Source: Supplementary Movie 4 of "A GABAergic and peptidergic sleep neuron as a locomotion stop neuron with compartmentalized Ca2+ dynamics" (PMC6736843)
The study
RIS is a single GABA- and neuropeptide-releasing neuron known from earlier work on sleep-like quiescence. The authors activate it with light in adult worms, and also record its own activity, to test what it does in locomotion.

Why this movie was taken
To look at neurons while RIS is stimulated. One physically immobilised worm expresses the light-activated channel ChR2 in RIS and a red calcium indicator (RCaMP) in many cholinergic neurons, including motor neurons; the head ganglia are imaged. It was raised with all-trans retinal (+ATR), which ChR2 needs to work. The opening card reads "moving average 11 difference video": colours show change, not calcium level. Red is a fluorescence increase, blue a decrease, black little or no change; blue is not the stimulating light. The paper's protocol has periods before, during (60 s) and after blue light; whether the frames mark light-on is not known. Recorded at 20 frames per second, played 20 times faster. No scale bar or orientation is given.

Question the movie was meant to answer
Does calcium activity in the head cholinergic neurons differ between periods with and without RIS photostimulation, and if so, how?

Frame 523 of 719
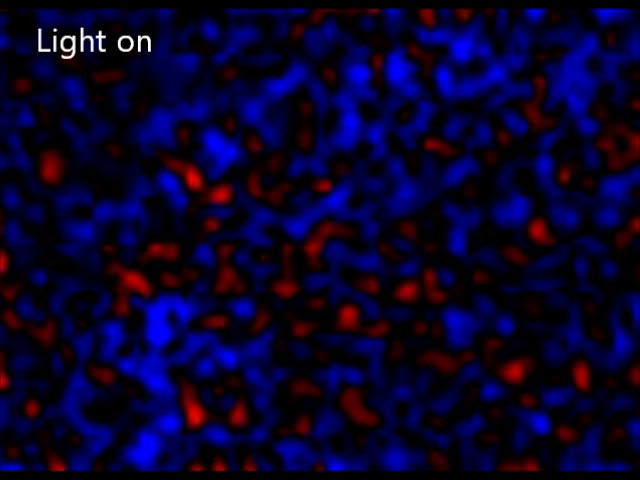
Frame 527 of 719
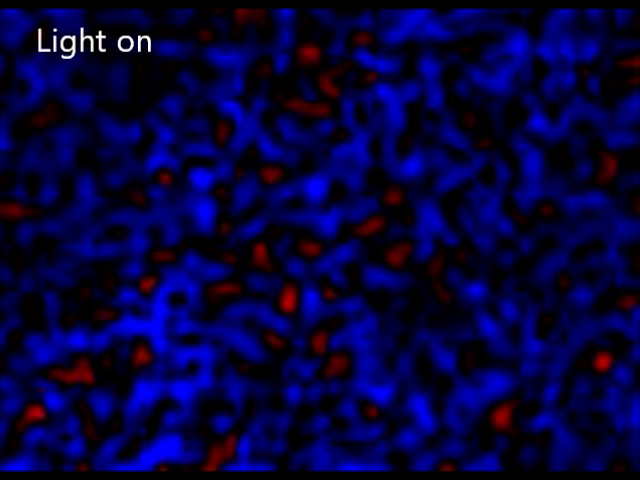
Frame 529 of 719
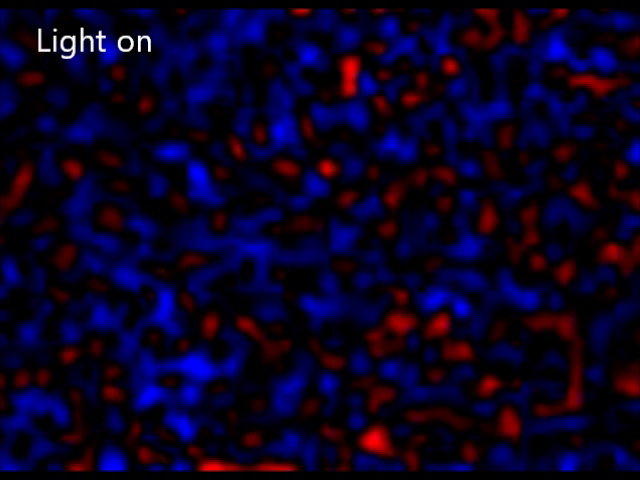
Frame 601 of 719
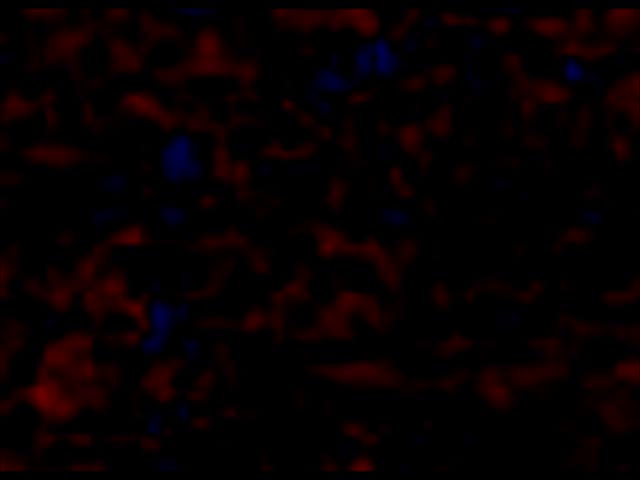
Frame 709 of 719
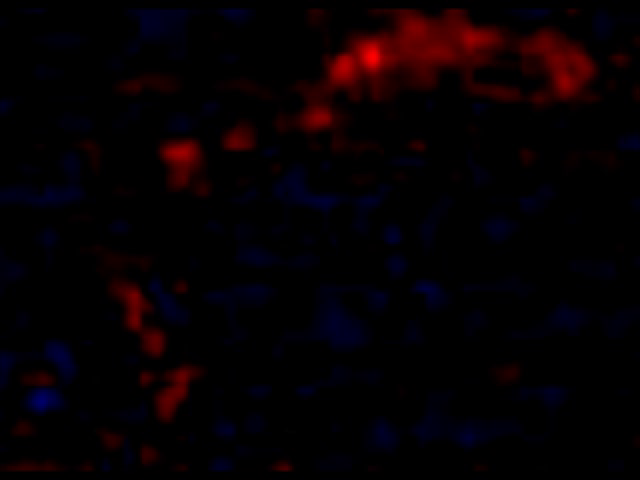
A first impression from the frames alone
Recovery is delayed and stepwise, far slower than ChR2 closure. Seen: the added noise vanishes at once at light-off. The first weak joint rise comes only around frame 643, with mainly band-limited rises near 677 and 687 and a clearer joint burst at 709. Known: ChR2 closes in tens of milliseconds, whereas neuropeptide action can last much longer. Inference: a slow after-effect outlasts RIS depolarisation, such as FLP-11 signalling, a lasting shift in network state, or slow recovery of premotor drive. Adaptation to light, LITE-1 effects or chance sparsity remain possible in one animal.

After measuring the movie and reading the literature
A 28-second silence after the light ends
In the one worm shown, head motor neurons stayed silent for about 28 seconds after the light driving a sleep neuron went off and then restarted their rhythm abruptly; the source paper plots this pause without discussing it, and its other recordings mostly recover within seconds.

The tests that would show why the pause happens, no-retinal or flp-11 animals and RIS calcium after light, are not available. What follows establishes a pause in one worm, not its cause.

RIS is a single neuron that can stop a worm. The movie shows head cholinergic neurons bursting together, losing that rhythm while RIS is driven, and recovering afterwards. The first reader proposed a delayed, stepwise, slow recovery.

The delay is real. If 'Light on' covers the paper's 60 s, each frame is about 0.67 s. A detector built from baseline bursts finds none for 28 s after light-off, and artificial bursts the size of the later real ones would mostly have been seen. At the baseline rate such a gap has a probability of about 1-2%; at the lower rate seen later in the movie, 6-11%.

The stepwise part is not supported. All 11 clear bursts that fall within the span of the paper's Fig. 3f line up with its bands, which none of 5000 random draws matched, so it is almost certainly the same recording. That continuous figure shows an abrupt restart followed by seven bands about 5 s apart. The movie looked sparser because only alternate frames were decoded. Two things cut the other way: the movie itself has fewer bursts after restart (4 clear in 51 s versus 8 in 60 s, not a significant difference), and they are much smaller. Dimming of the image prevents a fair comparison of strength.

Is this a general RIS after-effect? Evidence is mixed and leans against. Neither of two other movies repeats it: muscle fluctuates again within about 5 s and a crawling worm moves within about 2 s, though both used shorter light. Across 21 retinal and 18 no-retinal animals the post-light period is similar, although that measure uses capped 20 s windows. Weaker signs of lingering suppression exist: median pumping after light is about half of baseline with wide scatter, and mean speed remains slightly low 10 s later.

A lingering off-state after RIS drive is the likeliest account, at about even odds; FLP-11 is a candidate because RIS-induced immobility needs it. A light or sensor effect, or a spontaneous pause, remains possible. LITE-1 is unlikely, as the strain lacks it.

The source paper plots the pause without commenting on it, so nothing in the observation is new. Latency to first burst in its existing 39 animals would settle whether it matters.

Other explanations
1. Light or sensor after-effect unrelated to RIS (about 25%). FOR: no-ATR animals also show a longer period after light than before (about 1.27); image dimmer, and a bright signal decays over the first 8-10 s of 'After'; methods list jRCaMP1b while captions say RCaMP1h, so the lack of photoswitching reported for RCaMPs may not carry over. AGAINST: bleaching cannot hide bursts for 28 s and then reveal them. Test needed: no-ATR movie; not available.
2. Spontaneous pause (about 20%). FOR: n = 1; at the lower post-light hit rate P is 0.06-0.11. AGAINST: at baseline rate P is 0.009-0.023, and baseline is near-regular.
3. Graded, stepwise recovery, as the first reader wrote (about 5%). FOR: post-light bursts stay small; fewer decoded hits. AGAINST: 7 regular bands in Fig. 3f from 28 s on.
4. LITE-1: unlikely by genotype.

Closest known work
PMC6736843 (source, opened): nearest, same recording. Nothing is left as new in the observation; only the reading of the pause as an after-effect, which is untested, is not stated there.
PMC4805538 (opened): RIS activation immobilises larvae via FLP-11; behaviour, no post-light latency in the passages read.
PMC10038310 (opened): 1 min RIS activation and 1 min recovery in larvae; RIS calcium and mobility, not motor neurons; recovery trace not seen by me.
PMC7617803 (opened): RIS-induced immobility needs DMSR-1; no motor-neuron latency in passages read.
PMC7053779 (opened): RIS rebound about 1 min after its inhibition; opposite manipulation, similar time scale.
PMC3586699 (opened): RCaMPs lack R-GECO1-type photoswitching.

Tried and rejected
Masking by noise: rejected after light, not rejected for small bursts during light. Chance alignment of movie and figure: rejected. Chance sparsity: unlikely at baseline rate, not fully excluded at the lower post-light rate. Bleaching as sole cause: rejected by logic, not by a control movie. LITE-1: rejected by genotype. Generality: not repeated in Movies 1 and 3. Even-numbered frames could not be read. Six searches returned no title or abstract on motor-neuron recovery latency after RIS activation. Could not run: no-ATR, flp-11 or GABA-mutant comparison, varied light duration, RIS calcium.

